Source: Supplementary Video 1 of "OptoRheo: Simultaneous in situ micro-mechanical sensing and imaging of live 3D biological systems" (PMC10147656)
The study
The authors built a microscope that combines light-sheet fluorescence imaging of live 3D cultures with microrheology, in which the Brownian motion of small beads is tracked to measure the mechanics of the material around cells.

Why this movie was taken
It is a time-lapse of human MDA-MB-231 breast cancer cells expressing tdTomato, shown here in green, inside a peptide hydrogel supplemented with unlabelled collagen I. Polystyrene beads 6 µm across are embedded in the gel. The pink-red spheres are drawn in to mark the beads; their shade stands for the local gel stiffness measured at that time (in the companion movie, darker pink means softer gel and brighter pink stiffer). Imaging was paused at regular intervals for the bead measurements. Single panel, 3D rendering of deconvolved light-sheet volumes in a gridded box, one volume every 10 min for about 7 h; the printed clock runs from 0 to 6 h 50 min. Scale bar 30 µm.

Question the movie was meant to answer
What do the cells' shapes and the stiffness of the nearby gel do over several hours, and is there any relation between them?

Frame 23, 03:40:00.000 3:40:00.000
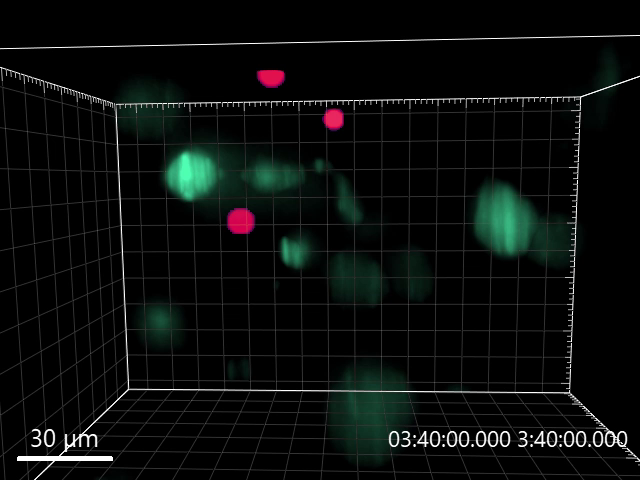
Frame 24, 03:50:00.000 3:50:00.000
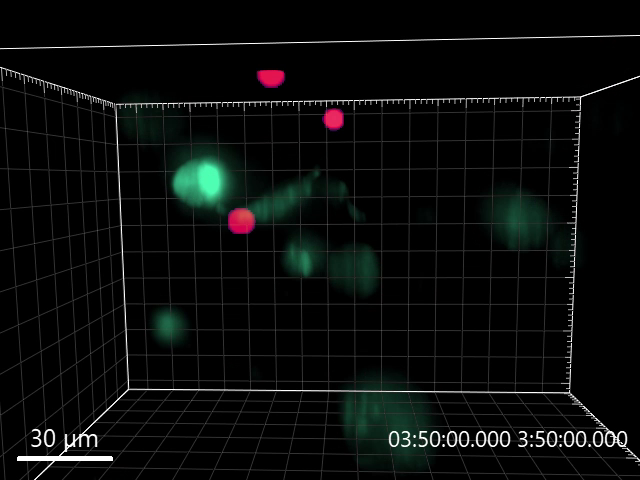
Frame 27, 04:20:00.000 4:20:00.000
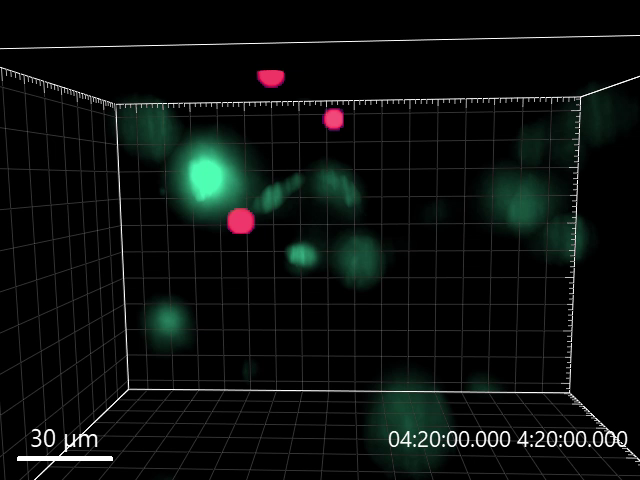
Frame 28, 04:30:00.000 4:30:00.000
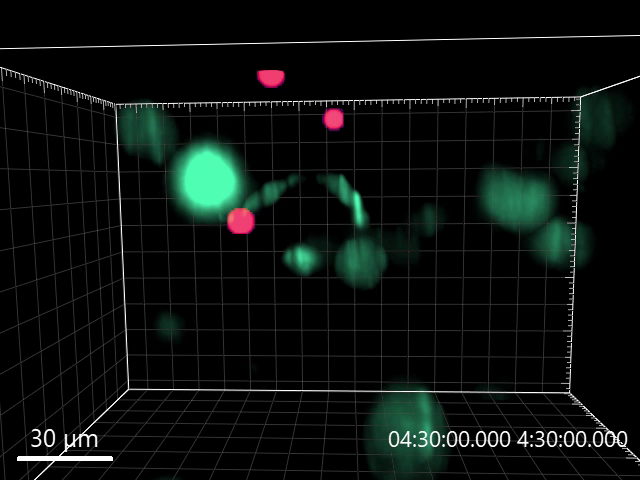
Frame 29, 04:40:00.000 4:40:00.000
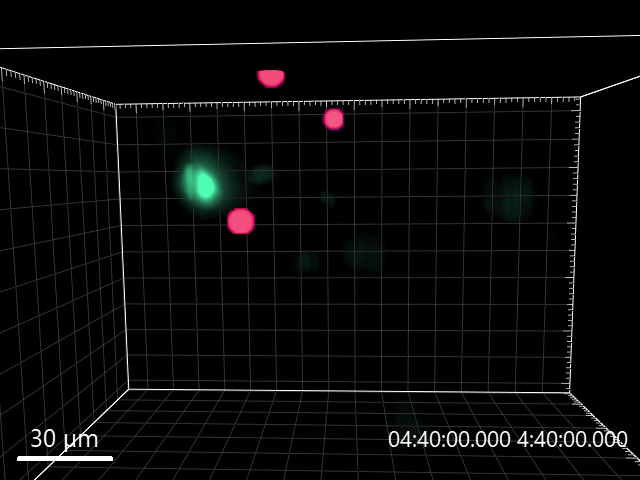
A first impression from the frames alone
The base of the process leaves its line, sits beside the bead for about 40 min, then returns: process or second cell?. Seen: by 3:50 the near end of the strand has moved about 12 µm toward the nearest bead while the arch near the tip stays put. It holds this slanted path to 4:30, but from 4:50 the strand again runs along its earlier line. By 5:50 the lobe has two rounded ends and a dark gap from the body. Inference: a process rooted in the body should move most easily at its tip, not its base. A second elongated cell, first pressed against the body and then sliding along it, would explain the mobile base, the gap and the two masses at 0:20 as well as one cell would. Against this, a spur joins the body to the bead region at 4:10 and a dim bridge fills the gap at 6:20. The return swing is not described in the notes.

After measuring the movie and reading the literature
Cancer cell strand bows sideways, then retracts
In one cluster of breast cancer cells, the inner part of a long strand bends sideways for about 40 minutes and then straightens as the strand shortens; a single published image shows it still joined to the cluster, but whether it is one cell's arm or a second cell cannot be told.

First, what cannot be settled: whether the strand is one cell's process or a second cell. That needs a nuclear label, two-colour cells or raw volumes. The cause of the movement is also untested. This is one event in one movie.

The movement is real. In 5 of 5 volumes from 3:50 to 4:30 the inner part of the strand lay 8-13 µm off its steady earlier line, and at 4:40 it was back. Some of this is drift: the body and two unrelated objects shifted together by about 3 µm right and 2 µm down. With drift removed, the base still moved 8-10 µm at first and about 4-5 µm at 4:30, while the outer arch stayed within 3 µm. The first reader's description therefore holds, with smaller numbers.

Is the base loose? The paper's Fig. 2c '300 min', a single plane, shows an unbroken loop from the body's flank down and up again to the arch. On that image the root has not moved away; the stretch beyond it has bowed. The movie itself is weaker evidence: a neck clearly brighter than its surroundings appears in 1 of 5 bowed volumes (frame 26, 4:10), and no volume shows the complete loop. A free cell sliding along the body is therefore unlikely, but not excluded.

The return coincides with shortening. Traced length was about 55 µm at 4:30 and 34 µm at 4:50; the outer segment vanished although a neighbour stayed as bright. Straightening by retraction is a fair inference from timing. Why the strand bowed is not known. Compression between held ends is not supported, since the end-to-end distance was 46 µm both before and at onset. The bead is a static drawing, so no pull can be read. The nearest bead's gel was softest at the 240-min reading, but the other two beads were softest at 120 min.

Evidence on cell number is divided. 'Cluster' in the caption, a blunt spindle beside a round body at '60 min' and a two-ended lobe at 5:50 favour two cells; the unbroken loop favours one. One cytoplasmic dye cannot decide.

The paper plots the bowed shape but, in the passages read, writes only of elongation and retraction. Its labels run ahead of the movie clock by eye, so 40 min may be a minimum. Supplementary Video 2 has no such strand. Bending and buckling of thin protrusions in collagen is known; what is left is one thicker, slower case, and a caution about reading gaps in rendered volumes.

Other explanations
1. The strand belongs to a second cell attached to the body (compatible with bowing). For: authors' word 'cluster'; Fig. 2c '60 min' shows a blunt-ended spindle beside an out-of-focus round body; two similar masses at 1:10 and 1:30; gap of about 55-59 grey levels between body and lobe (up to 164) at 5:50. Against: unbroken loop in Fig. 2c '300 min'; but one cytoplasmic dye cannot separate touching cells from one cell. About 55%.
2. One cell with one process. For: the same loop. Against: the same gap and spindle. About 45%.
3. A free second cell sliding along the body (first reader's idea). Against: the neck at frame 26 and the loop in Fig. 2c. Not excluded, because the neck is clear in only 1 of 5 movie volumes. About 15%.
4. Drift, rendering or a spliced volume. Drift is 0.5-2.4 µm toward the bead and does not reverse; the bow survives its removal and appears in a single-plane image. Under 5%.
5. Pull by, or attraction to, the bead. Bead glyph is static, depth unseen. Not testable.
6. Soft gel. The bottom bead reads lowest at 240 min (1.2e-2 Pa; 20.2e-2 Pa at 360 min, Table S1), but the other two beads were lowest at 120 min, and there are four readings and one event. Not supported as a cause.

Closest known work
Nearest: PMC8960877 (opened): filopodia, including tumour cells' in collagen I, bend, buckle, coil, grow and shrink. Same: reversible sideways bending of a process in 3D. Differs: thin actin protrusions, seconds to minutes. Left as new: a strand several µm thick, bowing at its inner end for tens of minutes, once.
PMC10147656 (source, opened): Fig. 2c shows the bowed shape without comment.
PMC7374753 (opened): 'twines' of fibroblast-like cells swing in 3D and sway from their base. Differs: cell type, fibre network, free tip.
PMC3534040 (opened): carcinoma cells extend long microtubule-supported protrusions in collagen gel, retracted with colchicine. No bow in the passages read.
PMC8331046 (opened): MDA-MB-231 filopodia expand to take cell body cytoplasm. No bow in the passages read.
PMC6863396 (abstract only): rear retraction in 3D matrix and membrane tension.

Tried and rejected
Drift as whole cause (removed; bow remains). Compression buckling (end-to-end distance did not fall at onset). Loss of the outer strand as dimming only (neighbour as bright in frames 30-31). Link brightness as a test of continuity: positive in 1 of 5 volumes, otherwise lost in halo or dimness. Gap brightness as a test of one cell or two: unreliable, saturated body and 12-fold brightness changes. Stiffness link: four readings, and 2 of 3 beads were lowest at 120 min. Bead displacement: static glyph. Repeated frames: none.

